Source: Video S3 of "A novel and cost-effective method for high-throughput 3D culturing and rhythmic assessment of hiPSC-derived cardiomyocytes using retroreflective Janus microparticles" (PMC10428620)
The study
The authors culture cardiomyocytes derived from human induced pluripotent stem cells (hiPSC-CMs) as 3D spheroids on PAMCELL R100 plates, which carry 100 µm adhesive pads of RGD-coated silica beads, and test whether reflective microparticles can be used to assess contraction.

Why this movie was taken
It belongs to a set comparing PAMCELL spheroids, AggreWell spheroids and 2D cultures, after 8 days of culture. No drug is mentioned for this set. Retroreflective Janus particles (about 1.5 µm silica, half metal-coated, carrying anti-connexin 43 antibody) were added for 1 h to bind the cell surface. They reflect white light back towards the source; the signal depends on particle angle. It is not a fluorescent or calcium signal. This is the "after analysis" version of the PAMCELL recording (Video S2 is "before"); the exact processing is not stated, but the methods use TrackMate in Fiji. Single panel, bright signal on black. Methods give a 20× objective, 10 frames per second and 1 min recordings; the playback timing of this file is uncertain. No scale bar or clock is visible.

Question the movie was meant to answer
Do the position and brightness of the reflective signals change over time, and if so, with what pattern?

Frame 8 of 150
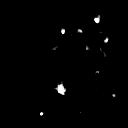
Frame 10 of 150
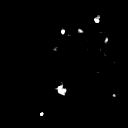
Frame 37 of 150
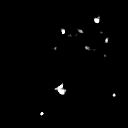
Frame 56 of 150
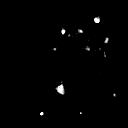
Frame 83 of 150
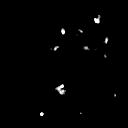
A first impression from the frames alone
The surface keeps changing slowly between beats and each contraction resets it. Seen: after each switch the cluster is compact, then opens a notch or gap before the next beat (frames 8 to 13, 26 to 30, 56 to 60). Late in the movie it erodes to a remnant at the end of the interval (124, 132, 141, 150) and refills at the next beat. Other sites also change late in the interval: the chain is clearest at 132, 141 and 150, the far-side inner reflector is often strongest then, and the elongated upper reflector often weakens. The notes say tissue in Video S2 is almost still at this phase. Inference: this could be slow viscoelastic tilt after fast recoil, residual cross-bridge tension decaying, or fluid and matrix re-equilibrating in the spheroid. Angle-sensitive caps may reveal a diastolic phase that lateral displacement misses.

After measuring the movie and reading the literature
Heart spheroid keeps slowly settling between beats
In one small beating heart-cell ball, the tissue and several reflectors on it keep shifting slowly until the next beat, and the display threshold makes this small change look like a cluster of reflectors dissolving and refilling.

Limits first. This is one spheroid, with no calcium signal, inhibitor, pacing or arrested control, so the cause is untested. The brightness effect is not clearly repeated in the two other cultures, and its beat-by-beat strength does not follow tissue drift (Spearman about -0.05, n=15).

What is seen is robust. In raw Video S2, which is not saturated, cluster brightness peaks three frames after contraction onset and falls in 15/15 beats; the elongated reflector falls in 14/15, while the far-side inner reflector rises in 12/15. The next contraction reverses the change: cluster up in 15/15, far-side inner down in 13/15. Background brightness is flat and late change is concentrated in the spheroid (7.1% of pixels against 0.2%). Opposite signs rule out lamp or bleaching effects. The chain is weak, and two bright reflectors show no late trend.

Two parts of the description need correcting. The threshold turns a 42% loss of raw end-of-interval contrast into a 91% loss in S3, and the reset is incomplete. And the tissue is not still: it drifts by roughly 0.3 pixel toward its final rest position in 15/15 beats on both axes, and in 13 and 14 of 15 after subtracting a small apparent background drift. It runs past its end-rest position in y and returns, in three of four quadrants; the upper right behaves differently.

The most economical reading is the slow tail of mechanical relaxation, reported by angle- or focus-sensitive particles. Passive settling, residual tension and particle-level rearrangement remain possible. The claim that the caps reveal a phase missed by lateral displacement is contradicted, because lateral displacement shows a late phase in the same recording.

In the other cultures, reflector position creeps late in 3 of 3 reflectors in 2D and 2 of 5 in AggreWell, but brightness does so weakly in 1 of 8.

The source paper plots displacement. Fig. 9b declines through most intervals, Fig. 9a changes slightly between peaks, and Fig. 10 has slow tails. The passages read do not discuss this phase. Supplementary figure images could not be displayed. Viscoelastic relaxation is established, although one opened paper describes rapid return of single cells; clusters have been followed in 3D. What remains new is small: site-specific brightness change within the resting interval of one spheroid. A myosin inhibitor, slower pacing and height imaging would decide its cause.

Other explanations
1. Threshold or compression alone: about 3%. Against: raw unsaturated change in 15/15 beats; keyframe-like spikes at 53 and 105 are not beat-locked. For: the threshold does create the dramatic erosion.
2. Monotonic drift, bleaching or particle loss: about 2% for the within-beat change; it does account for the whole-movie fade. Against: the saw-tooth reverses each beat and signs differ by site.
3. Residual cross-bridge tension or slow calcium decay: untested; about 35% that it contributes, overlapping the main explanation.
4. Focus or height change rather than tilt: untested; about 30% that it contributes.
5. Fluid or matrix re-equilibration: untested; about 10%.
6. Particle-level change unrelated to tissue drift (particles shifting within their attachment or in the cluster): the absent per-beat correlation and weak repeat allow it; about 20%.
7. A diastolic phase that lateral displacement misses: about 5%. Against: lateral displacement shows a late phase in 15/15 beats here and in Fig. 9b. For: a residual orthogonal to the contraction image exists, but overshoot along another path would give it.

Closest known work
Nearest: PMC10428620 (source, opened). Same: the recordings and displacement traces, some with a slow decline between beats. Different: no brightness by beat phase in what I could read. What is left as new is only the site-specific, opposite-sign brightness change within the interval, in one spheroid.
PMC10643565 (opened, passages): 3D optical-flow contraction and relaxation of hiPSC-CM clusters; no late creep in the passages seen.
PMC11143964 (opened, passages): nonlinear viscoelastic relaxation of cardiomyocytes; it says cells rapidly return to their original configuration, which speaks mildly against a long single-cell creep.
PMC11157657 (opened, passages): about 40 nm vertical displacement by interferometry, contraction and relaxation separated; 2D.
PMC5618030 (opened, passages): video beat plots of cardiac organoids; no late phase in passages seen.
PMC7932984 (abstract only): myofibril relaxation slow then fast, opposite order.
PMC13505484 (abstract only): contributors to diastolic stiffness; candidate mechanisms.

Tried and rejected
Per-beat coupling of cluster and tissue slopes: none found. Residual correlation after removing mean phase: -0.04. Pure rigid translation: contradicted by the upper-right quadrant. Perfectly still background: pooled background has a small apparent dy drift (t=2.3) and the top box a dx drift of -0.011 (t=-2.9); tissue drift survives subtraction. Keyframe timing: not beat-locked. Onset misassignment: slopes persist at phases 3-6 and 4-7. First displacement estimator diverged on its self-test and was discarded; corrected version passed. Colour: from phase 3 to 8 the cluster falls in red (118.6 to 110.6) and blue (204.0 to 200.5) but little in green (102.6 to 101.4), which plain dimming does not explain. AggreWell reflectors a, b, e: no late trend. Eight literature searches returned no report of beat-phase brightness of retroreflective particles; that is not proof of absence.

